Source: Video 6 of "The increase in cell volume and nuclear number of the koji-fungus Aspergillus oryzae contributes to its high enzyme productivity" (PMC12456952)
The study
The authors examine hyphal width, cell volume and nuclear number in A. oryzae and other filamentous fungi, and ask how these relate to enzyme secretion, gene expression, nutrients and strain breeding.

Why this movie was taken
It illustrates the method used to collect hyphae of different width (thick and thin) separately for RNA sequencing. Strain RIB40 was grown from conidia on sterilized membrane slides wetted with liquid minimal medium, without shaking, at 30°C for 3 days, then handled on a PALM MicroBeam laser microdissection system (Carl Zeiss). The movie is a single-panel view from the instrument; no fluorescent marker is mentioned for it. A green cross-shaped mark, a drawn outline and small yellow labels appear over the image; they look like software overlays, but the paper does not explain them. The small dark dots in the background are not identified either. Scale bar 150 µm. No clock is printed, and the frame interval and playback speed are not given.

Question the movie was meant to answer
How is a chosen hypha selected and handled with the laser, and what happens to it and to the area around it?

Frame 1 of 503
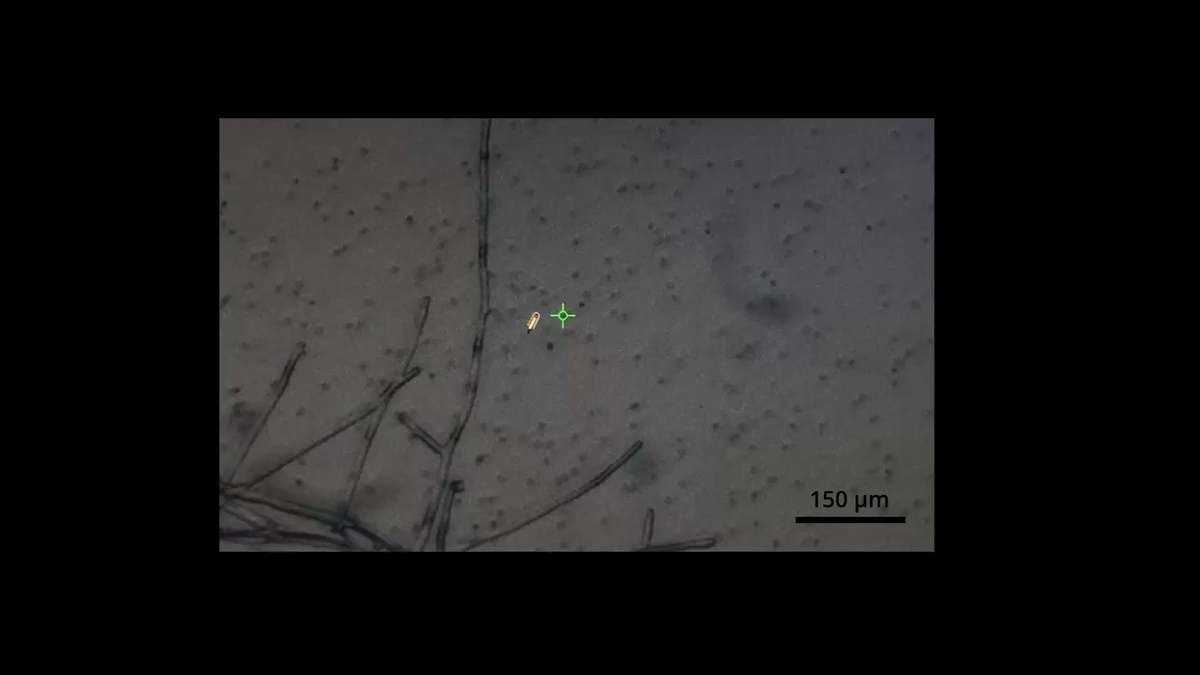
The subject is the edge of an *Aspergillus oryzae* mycelium on a membrane slide, grown from conidia for three days. Each hypha is a walled tube that, in filamentous fungi generally, extends at its tip as vesicles deliver new membrane and wall-building enzymes, while turgor keeps it stretched. Perforated septa divide it into multinucleate compartments, and branches create new tips. RNA extracted from a whole colony pools thick and thin hyphae, and neighbouring compartments of one hypha can exchange cytoplasm. Laser microdissection can instead isolate a chosen stretch by cutting the membrane beneath it, so that transcripts can be compared by width.

Here the hyphae are intact and uncut. A crowded mat sends separate hyphae into open membrane, where several end freely. One long hypha, roughly 10–15 µm across by the scale bar, runs past the others and carries a short side branch; dark bands across it may be septa or dense cytoplasm. A curved neighbour broadens from a narrow stalk toward its free end, so width may vary even along one hypha, unless its stalk is simply out of focus. Contrast comes from unstained walls and contents, so nuclei and gene activity are not visible, nor can one frame show whether tips are growing. The scattered dots could be ungerminated conidia or membrane texture. The pencil-shaped cursor rests over bare membrane, with no outline drawn yet.

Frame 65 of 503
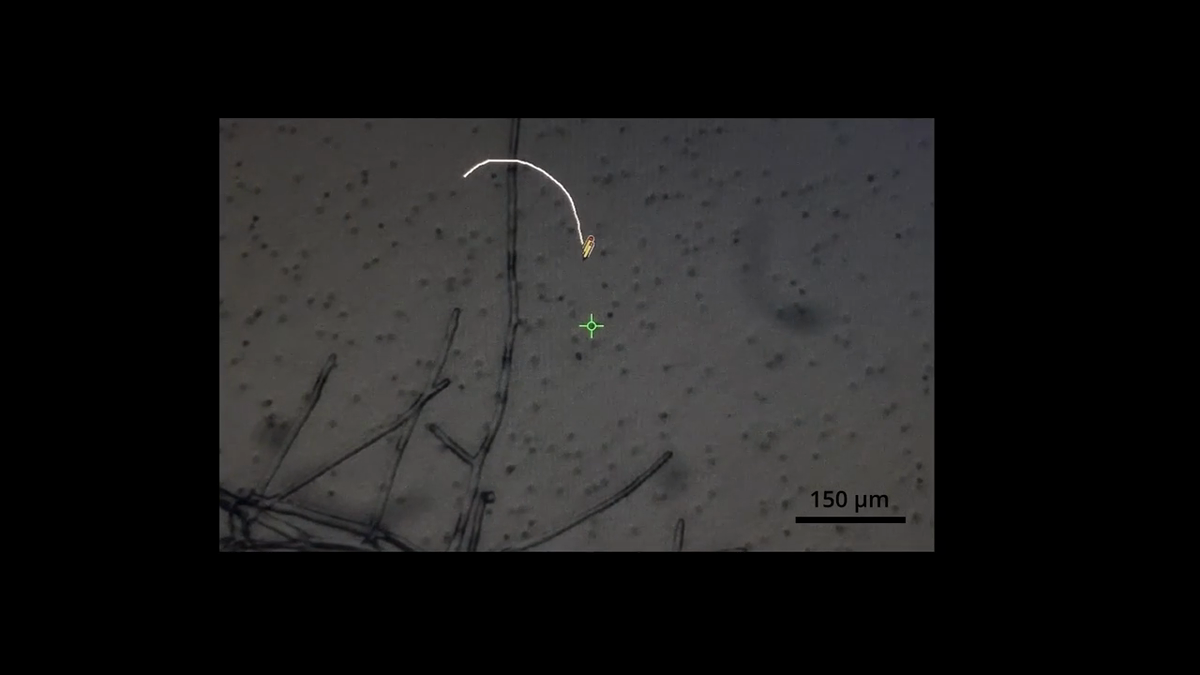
The long hypha is being marked as the sample but remains uninjured. The pointer first passes along this hypha, then a line starts on one side of it, crosses it well away from the mat, and bends back over bare membrane about 90 µm from its wall. The tube stays continuous beneath the line, so this is a drawn path, not a laser cut. If the laser follows it, that wide margin would probably spare the wall and cytoplasm alongside, leaving the crossing point as a place where the hypha is severed. The line begins on an unbranched stretch clear of other hyphae, which would help keep RNA from hyphae of other widths out of the sample.

The dark bands hold their places along the hypha, favouring septa or settled contents over streaming cytoplasm. All hyphae shift together with the cross mark, so this is drift of the view, and no tip growth or new branching is evident.

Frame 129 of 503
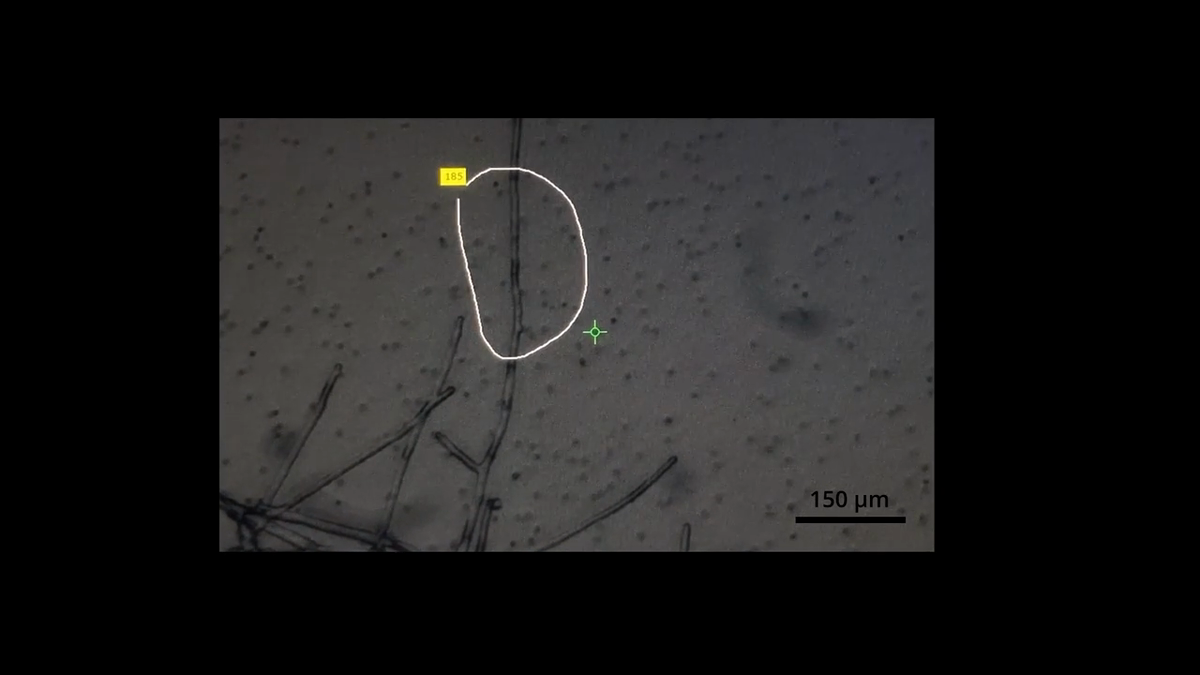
The hypha is still a continuous, living-looking tube, but a stretch about 260 µm long is now marked out. The drawn line crosses it a second time nearer the mat and returns along its other side, stopping about 25 µm short of where it began. A cut along this path would sever the hypha at two points. The line passes just outside a neighbour's tip and leaves out the side branch, so the sample would hold RNA from this one hypha.

Cutting would open the compartments at both ends. In *A. oryzae*, Woronin bodies are known to plug septal pores after injury; if the dark bands in this stretch are septa, such plugging could limit cytoplasm loss from the middle. The gap may become an uncut bridge of membrane, or the outline may simply be unclosed; the number 185 beside it is unexplained. No tip growth, leakage or wall collapse is visible.

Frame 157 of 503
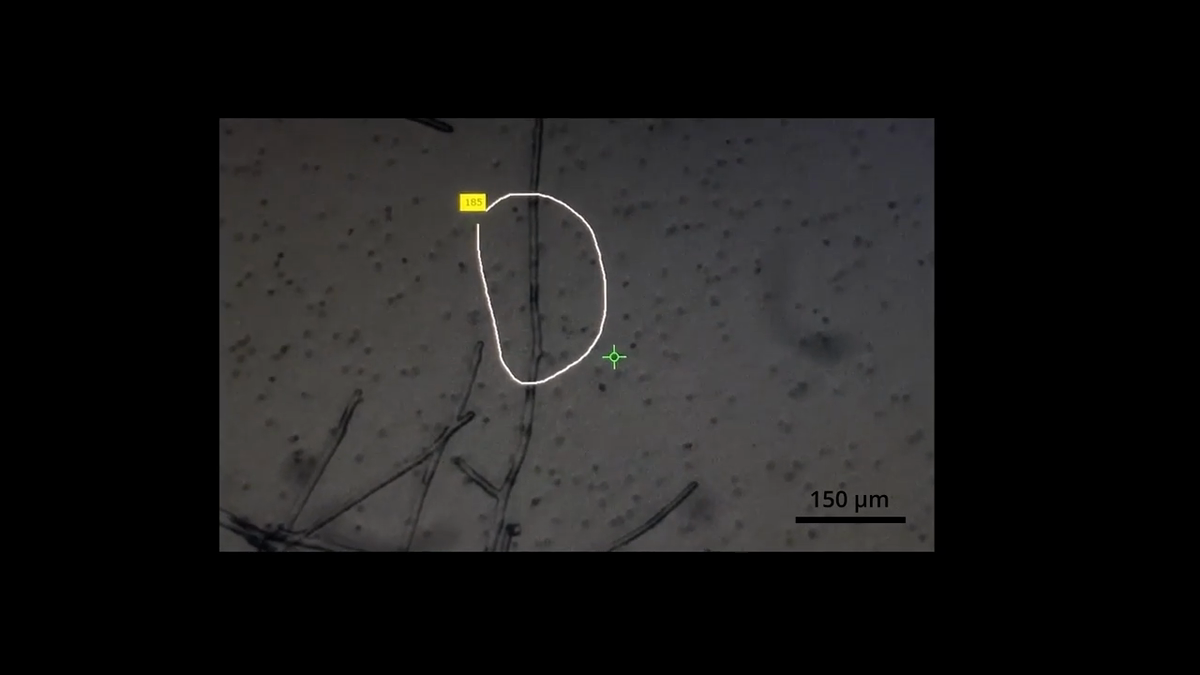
The marked hypha stays intact, with no sign of a laser wound. Its walls run unbroken through both planned crossings, and its dark bands keep their places. The mat, neighbouring tips, outline and cross mark all shift by the same amount, so this is movement of the recorded view, not growth or detachment. The neighbour's tip keeps its distance from the line. Hyphae of this fungus typically extend by micrometres per minute, so if this interval lasts only seconds, still tips would not mean growth has stopped.

The shift brings the free end of another hypha into view, roughly 100 µm outside the outline, so it should not contaminate the sample. Inside the outline, the chosen hypha has a small bump on one side, about 40 µm from the crossing nearer the mat. It may be a young branch or just a kink in the wall. It does not lengthen here, and if it is a branch, the sample would include a little of a new growth site.

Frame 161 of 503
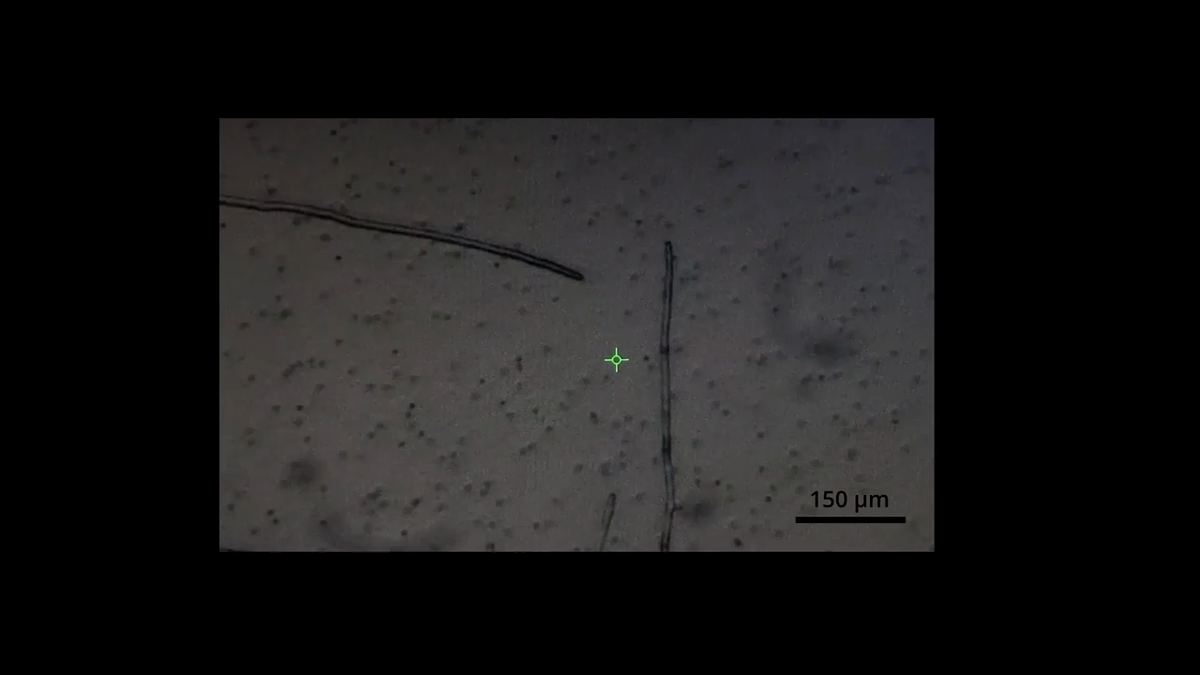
The chosen hypha is still whole, and its growing end can now be placed. The view blurs, then returns sharp on a shifted field without the outline. This is the same hypha: its small bump, its dark bands and the neighbour's tip keep their spacing, so the blur was refocusing or a clip change, not lysis. The wall is continuous where the outline crossed it, and the dark band near the outer crossing was there before, so it is not a laser wound.

The hypha ends in an intact, rounded free end, probably its apex, about 140 µm beyond that crossing. The clearest dark bands lie about 145 and 280 µm behind the tip. If they are septa, the marked stretch begins almost at the first one and samples the next compartments; if they are not, it may include part of the apical compartment, which averages about 360 µm in *A. niger* (PMC5519613). Either way the sample excludes the tip, where secretory vesicles concentrate in filamentous fungi. In *A. oryzae*, α-amylase mRNA was found behind the tip rather than in it (PMC7536267), so a sample without the tip could still report secretion genes. The bump and the neighbour's tip have not lengthened. The dots keep their places among the hyphae, as conidia or membrane texture would.

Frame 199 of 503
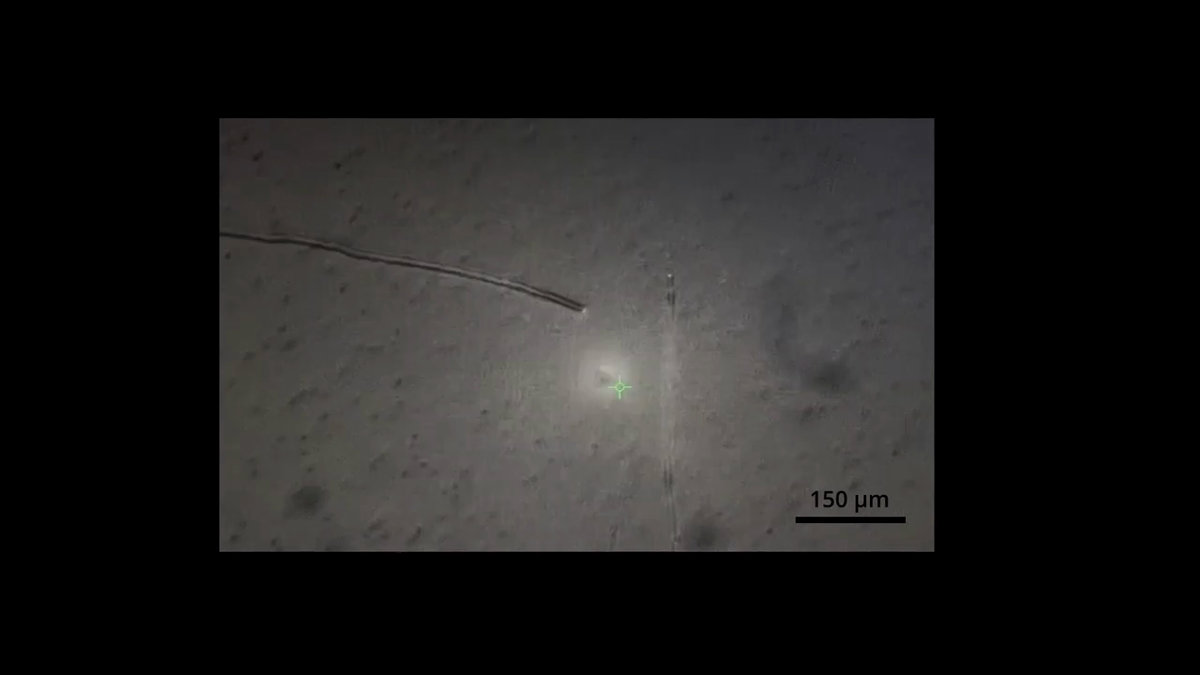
The laser has probably begun acting on the membrane beside the chosen hypha rather than on the hypha itself. Until late in this interval both hyphae stay unchanged and shift only with the view. Then a bright glow with a small dark mark inside it appears on bare membrane, about 85 µm from the wall and roughly level with the planned outer crossing. This fits a start at the outline's margin, where the membrane, not cytoplasm, would absorb the damage. The mark may be a first perforation, but no continuous cut is visible.

The chosen hypha fades to a pale strip, yet its tip and the dark band farther back keep their spacing. The other hypha turns pale-edged and the dots dim too, so a change of focus or exposure explains this better than lysis. Unstained hyphae lose contrast easily in this way. Local membrane lifting could add to it, and injury at the planned crossing cannot be judged through the haze.

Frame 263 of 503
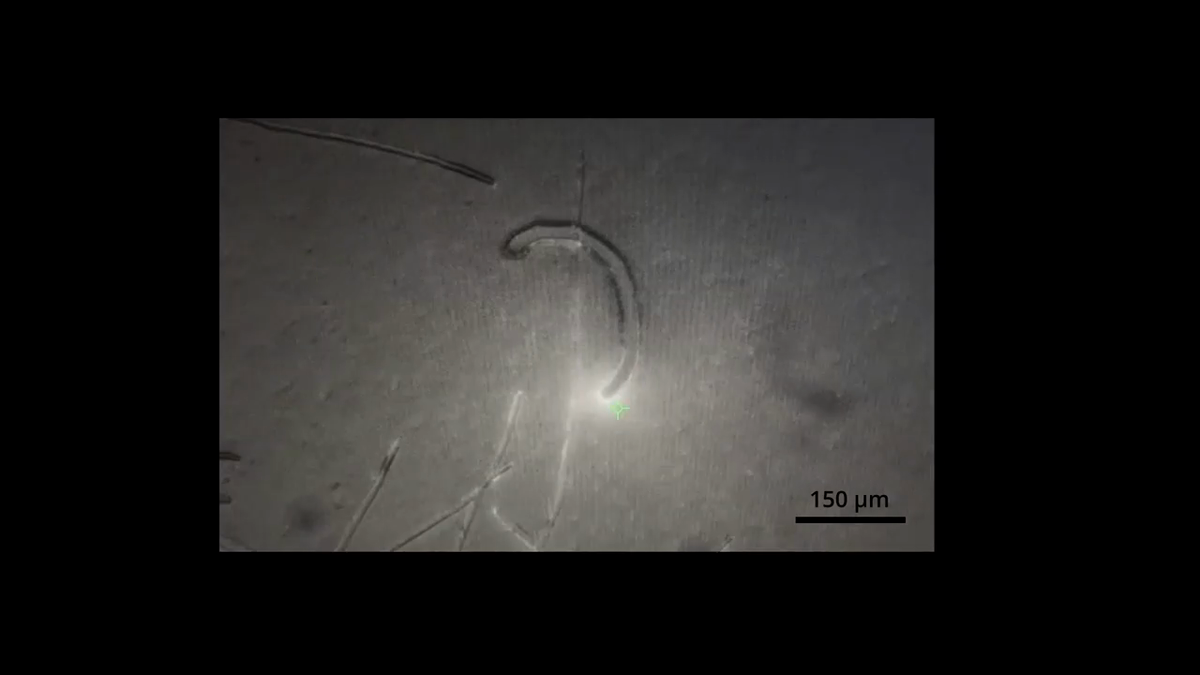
The laser has now cut across the chosen hypha at its outer crossing, probably opening its cytoplasm there, while the side toward the mat is not yet cut. The laser track grows from the mark on bare membrane, crosses the hypha, then runs along its other side about 65 µm from the wall. Whether the wall is cut right through cannot be read in the glare. By the end the track bends back toward the hypha, about 45 µm short of the second crossing. The glow stays at a fixed place just beside the cross mark while the hyphae shift, so the stage is carrying the specimen past a fixed beam.

Roughly 100 µm of apex is left outside the sample, less than the 140 µm or so left out by the drawn line, so the beam has landed nearer the tip than planned. None of the dark bands lies in this apical part. If the bands are septa, the apical compartment itself has been opened, with no septum between the wound and the tip to plug. The apex stays in line with the marked stretch without obvious recoil, so both are probably held by the membrane. No efflux is visible, but glare and changing focus would hide a small leak or turgor loss. Nearby hyphae also turn pale, which supports an optical cause for the earlier fading. The neighbouring hyphae remain uncut.

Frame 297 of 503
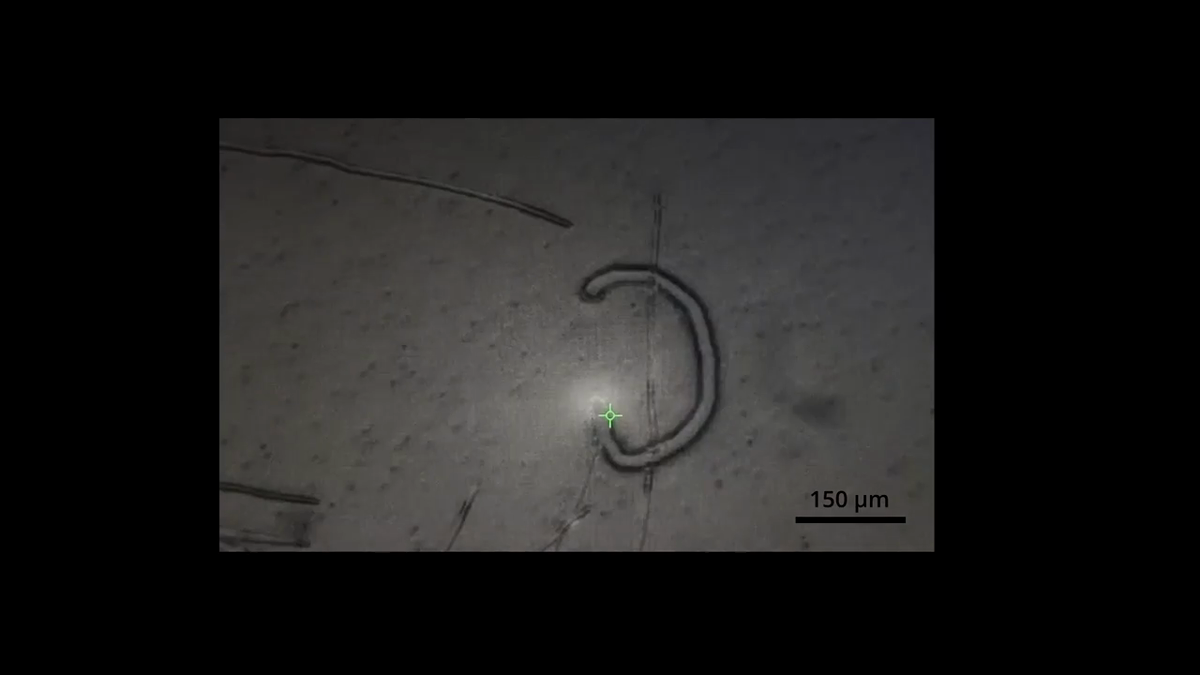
The laser has now crossed the chosen hypha on the mat side as well, so the marked stretch, about 240 µm long, is cut from the mycelium that supplied it as well as from its apex. The laser track crosses the tube midway through this interval, then turns up its other side over bare membrane. It passes only about 10 µm to the mat side of the hypha's small side bump, where the drawn line had left nearly 40 µm, so this cut too lies nearer the tip than planned. About 145 µm separates the two ends of the track, so an uncut bridge still holds the piece between its stumps.

As contrast returns, the isolated stretch again shows two parallel walls and its dark band, so the earlier fading was optical rather than lysis, and injury appears confined to the crossings. Both ends have probably lost turgor and some cytoplasm; septal plugging could limit that, as it does in burst *A. oryzae* hyphae (PMC10023807), but neither leakage nor plugging is resolved. Transcripts could still change or degrade after wounding, so quick collection would matter.

The track passes right at the neighbour's tip and may have grazed it; glare prevents a clear reading.

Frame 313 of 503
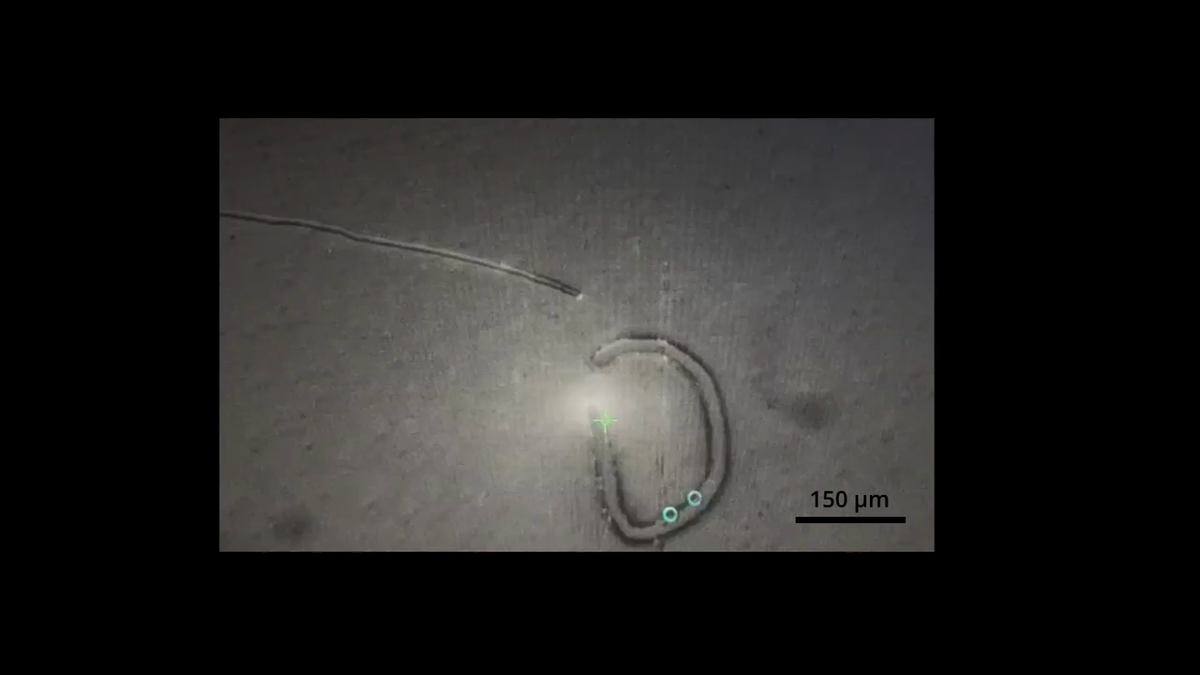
The isolated stretch of hypha is now held mainly by a narrowing bridge of membrane, as the laser cuts back toward its starting point. The track advances over bare membrane about 80 µm from the hyphal wall, and the gap between its two ends shrinks from roughly 140 to 65 µm. No new wound is made in the chosen hypha. Its piece stays in line with both stumps, so the remaining membrane still holds it firmly.

The hypha switches between a pale strip and two dark walls several times, while the track and other hyphae change contrast too. Lysis would not reverse this way, which strengthens the optical explanation. Turgor and septal plugging at the severed ends remain unresolved.

The neighbour's tip lies against the outer edge of the track, so a slight injury there is possible, with perhaps a trace of its material in the sample. The two rings that move in across the field are probably software marks, not spores.

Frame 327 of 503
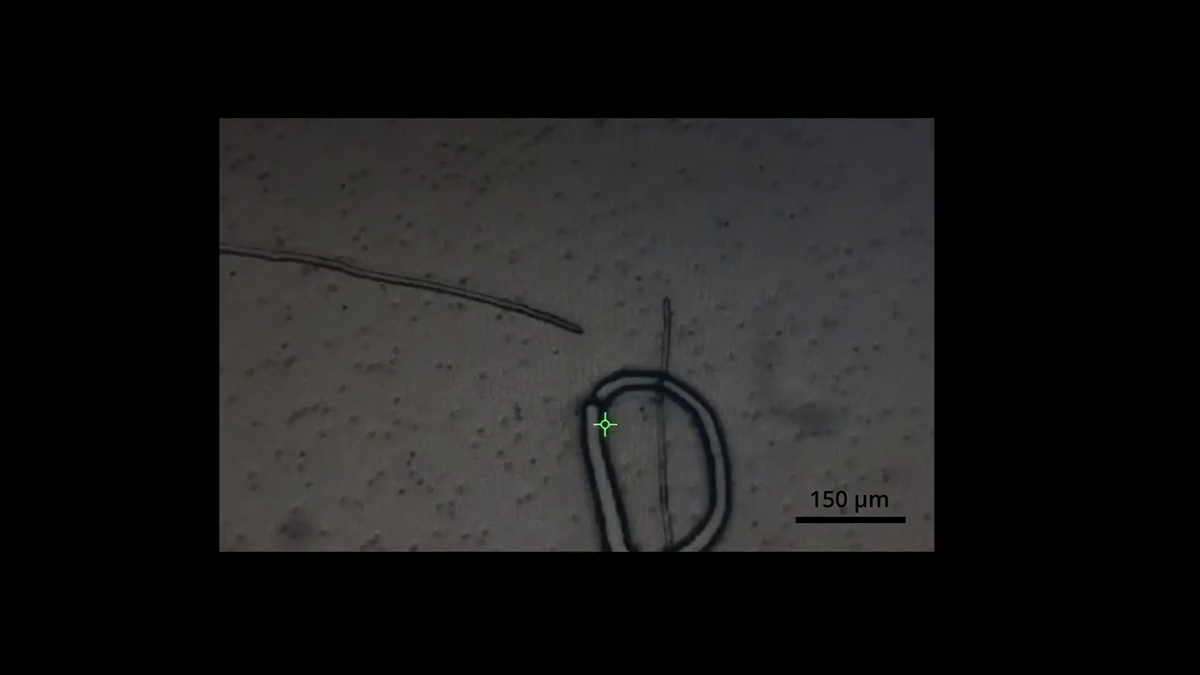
The isolated stretch of hypha is now almost free, hanging on a sliver of membrane. The laser track closes over bare membrane until only about 10–15 µm separates its two ends; then the glow dies away, so the cutting has probably stopped. Leaving a small bridge would keep the piece flat and in register until it is lifted out. The piece now sits about 5 µm nearer the detached apex than before cutting, judged from the dots around it, as expected if the membrane inside the loop is free to move except at its bridge.

In the sharper, darker view the hypha regains two clear walls, both in the cut-off apex (about 100 µm) and inside the loop, and the background dots return. This confirms that the fading was optical. Neither part has visibly burst or flattened, though turgor loss and septal plugging could escape this contrast.

A dark strip about as wide as the hypha spans the track at the outer crossing: it could be wall residue, an incompletely cut wall or an edge of the membrane, so a thread of attachment to the apex remains possible there. The mat-side crossing is out of view. The other hypha, its tip roughly 70–80 µm from the track, shows no injury or growth.

